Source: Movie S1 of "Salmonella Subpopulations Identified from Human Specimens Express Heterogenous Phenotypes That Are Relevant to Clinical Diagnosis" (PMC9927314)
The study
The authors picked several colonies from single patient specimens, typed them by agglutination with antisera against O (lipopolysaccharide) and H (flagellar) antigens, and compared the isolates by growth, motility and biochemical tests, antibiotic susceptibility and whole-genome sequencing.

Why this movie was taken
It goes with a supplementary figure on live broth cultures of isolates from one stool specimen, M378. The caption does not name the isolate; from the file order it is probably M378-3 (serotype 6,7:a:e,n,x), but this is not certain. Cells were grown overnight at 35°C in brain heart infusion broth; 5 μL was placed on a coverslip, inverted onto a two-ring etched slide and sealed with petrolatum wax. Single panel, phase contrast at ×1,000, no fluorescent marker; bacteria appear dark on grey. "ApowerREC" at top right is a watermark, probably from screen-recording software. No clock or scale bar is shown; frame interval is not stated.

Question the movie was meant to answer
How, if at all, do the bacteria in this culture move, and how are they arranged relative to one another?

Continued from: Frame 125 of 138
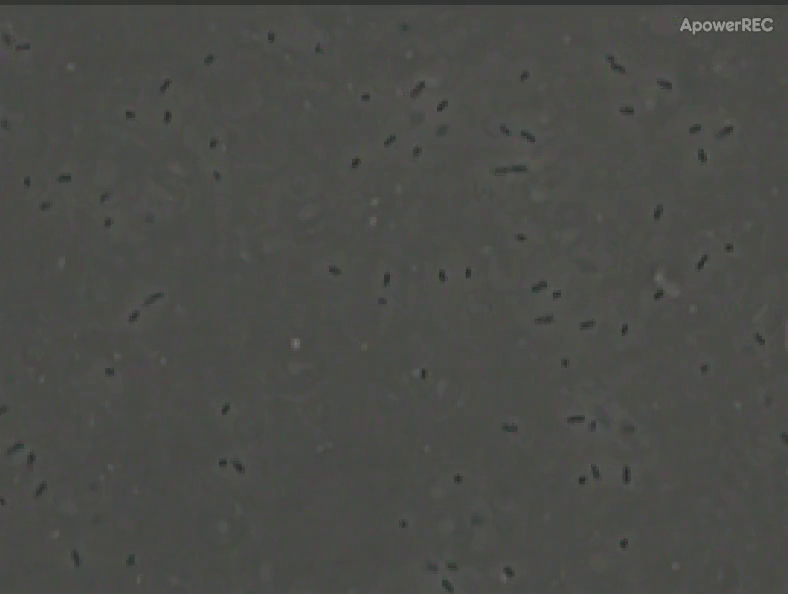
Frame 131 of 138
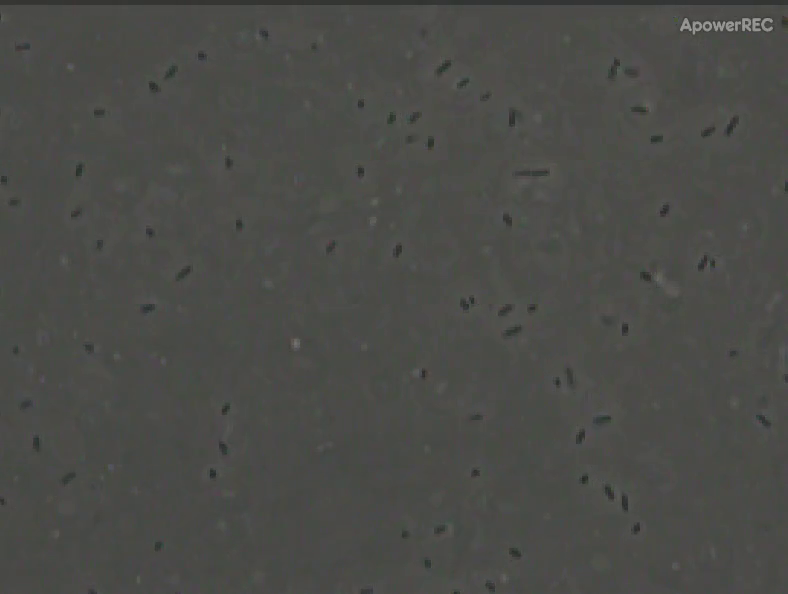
The cells still swim past one another, and no candidate bond tightens. The small pair left of the debris moves down and left by two to three short-cell lengths with its gap widening, and a third rod beneath travels the same way. A shared current does not explain this, because a rod next to them swims right and others nearby go up. These three are probably just on similar headings, which also accounts for the pair's long companionship better than a septal link does.

New meetings replace old ones. The two rods swimming down near the centre converge almost to touching, two rods above the long one meet in an L, and a short cell swims up to the tethered rod right of the debris. All are too recent to call adhesion. At left, two slow rods lying nearly end to end part. The rod that had left the V at lower right keeps going up and left for almost four lengths.

The long rod shifts right along its axis by about half its length, its midline notch still visible, so joined sisters remain likely.

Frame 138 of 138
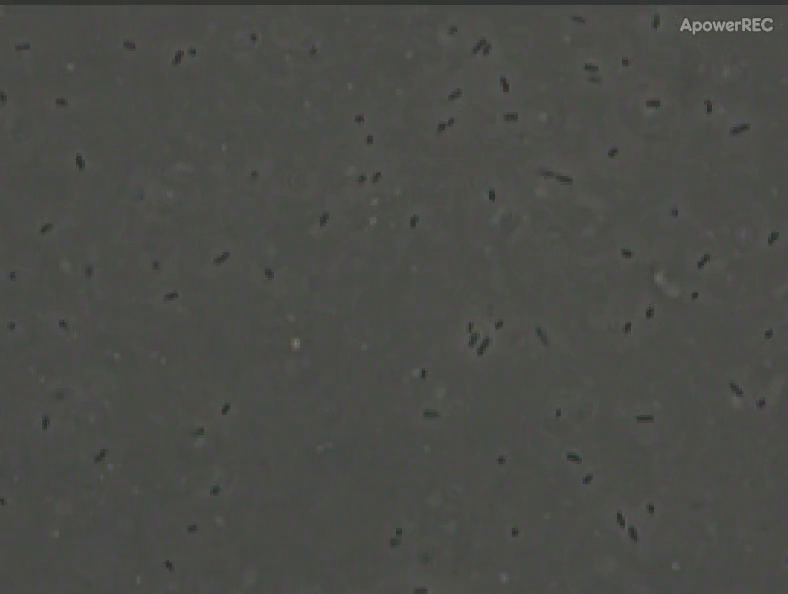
The cells end the movie dispersed and still swimming, a typical rod covering about two short-cell lengths in these last frames. The short cell that reached the tethered rod right of the debris slips past and leaves by two to three lengths, and the L above the long rod opens as one member swims off, so neither had adhered.

Near the centre, several courses cross at once: two rods coming down and two or three coming from the right arrive together and make a compact group of at least four. The cells were on converging headings, so crossing paths are enough to explain it, and the recording ends before sticking can be tested. At lower right two rods also stay close while heading down.

The long rod moves right by about half its length, roughly along its axis, as one half fades; its notch still favours joined sisters.

Overall, most cells swim along their own axes in independent directions, so their flagella are very probably present and turning, though the filaments cannot be seen. Most contacts break as soon as the partners swim on, which argues against autoagglutination. The few cells that hold their places are probably attached to the glass. The movie cannot reveal which O or H antigens are present.

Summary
These *Salmonella* cells are motile, separate rods. In about three quarters of all observations a cell is swimming, and a typical swimmer covers one short-cell length in every three distinct frames. Displacement keeps growing almost in proportion to time, which Brownian motion cannot do. Swimmers lie within about 13° of their path (chance would give 45°), and close neighbours show almost no common direction, so flow is not carrying them. One rod crosses most of the field between frames 22 and 138, about 40 short-cell lengths net, and another swims down from the top edge past the debris for about 36 (20–138). Courses are smooth or gently curved; sharp turns are uncommon, though brief tumbles could be missed. About one observation in ten is of a cell that holds its place, probably on the glass. Contacts usually last only a few frames: a V-shaped pair passes by frame 27, two head-on rods pass between 27 and 36, two more between 109 and 114, and others by 125. One pair travels together from frame 1 to about 57 and then separates. A compact group of at least four rods forms on converging courses by 138, too late to test for sticking.

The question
The cells move by swimming, and they are arranged singly, with brief pairs and trios but no lasting clumps or chains (frames 1, 45, 85, 114 and 138). In other work, *Salmonella* runs when its motors turn counterclockwise and bundle the flagella (PMC8390861), so functional flagella are the best explanation, although none can be seen. If this is M378-3, swimming fits its typed H antigens. Dispersal fits an intact O antigen: in a serogroup C1 *Salmonella*, losing the O7 antigen increased auto-aggregation and impaired motility in salt-containing medium (PMC4161368). This movie does not show either antigen. The study's companion movie gives a contrast, with many cells in irregular clumps from its first frame. Absolute speed is unknown without a frame interval; at ordinary video rate and a 2 μm cell it would be very roughly 15–20 μm/s.

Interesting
1. Some rods are held at one point yet change angle. One beside the debris swings from level to steep and back without travelling (1–138), and one at upper right moves in, stops by about frame 45 and then only changes tilt. They may be tethered by a pole or a filament, with motors idle or weak. Moderately sure. Faster timed imaging, with and without a proton uncoupler, would show whether motors turn them.

2. The long rod swims as one unit with a midline notch, about nine of its own lengths from frame 45 to 138, along its axis but more slowly than the short rods. It is probably two sisters still joined, whose flagella must push a longer body. Fairly sure of a joined pair, unsure of the cause. Membrane and DNA stains would show a septum and two nucleoids, and flagellar labelling would show whether one bundle or two drive it.

3. A few pairs keep company. The early central pair might be sisters that release around frame 57, but the lower-right pair (about 84–113) formed from two cells seen to arrive separately, so weak adhesion or the flow that close swimmers create must also occur. Low confidence in which. The same culture with a *motA* mutant would test whether pairs last without swimming.

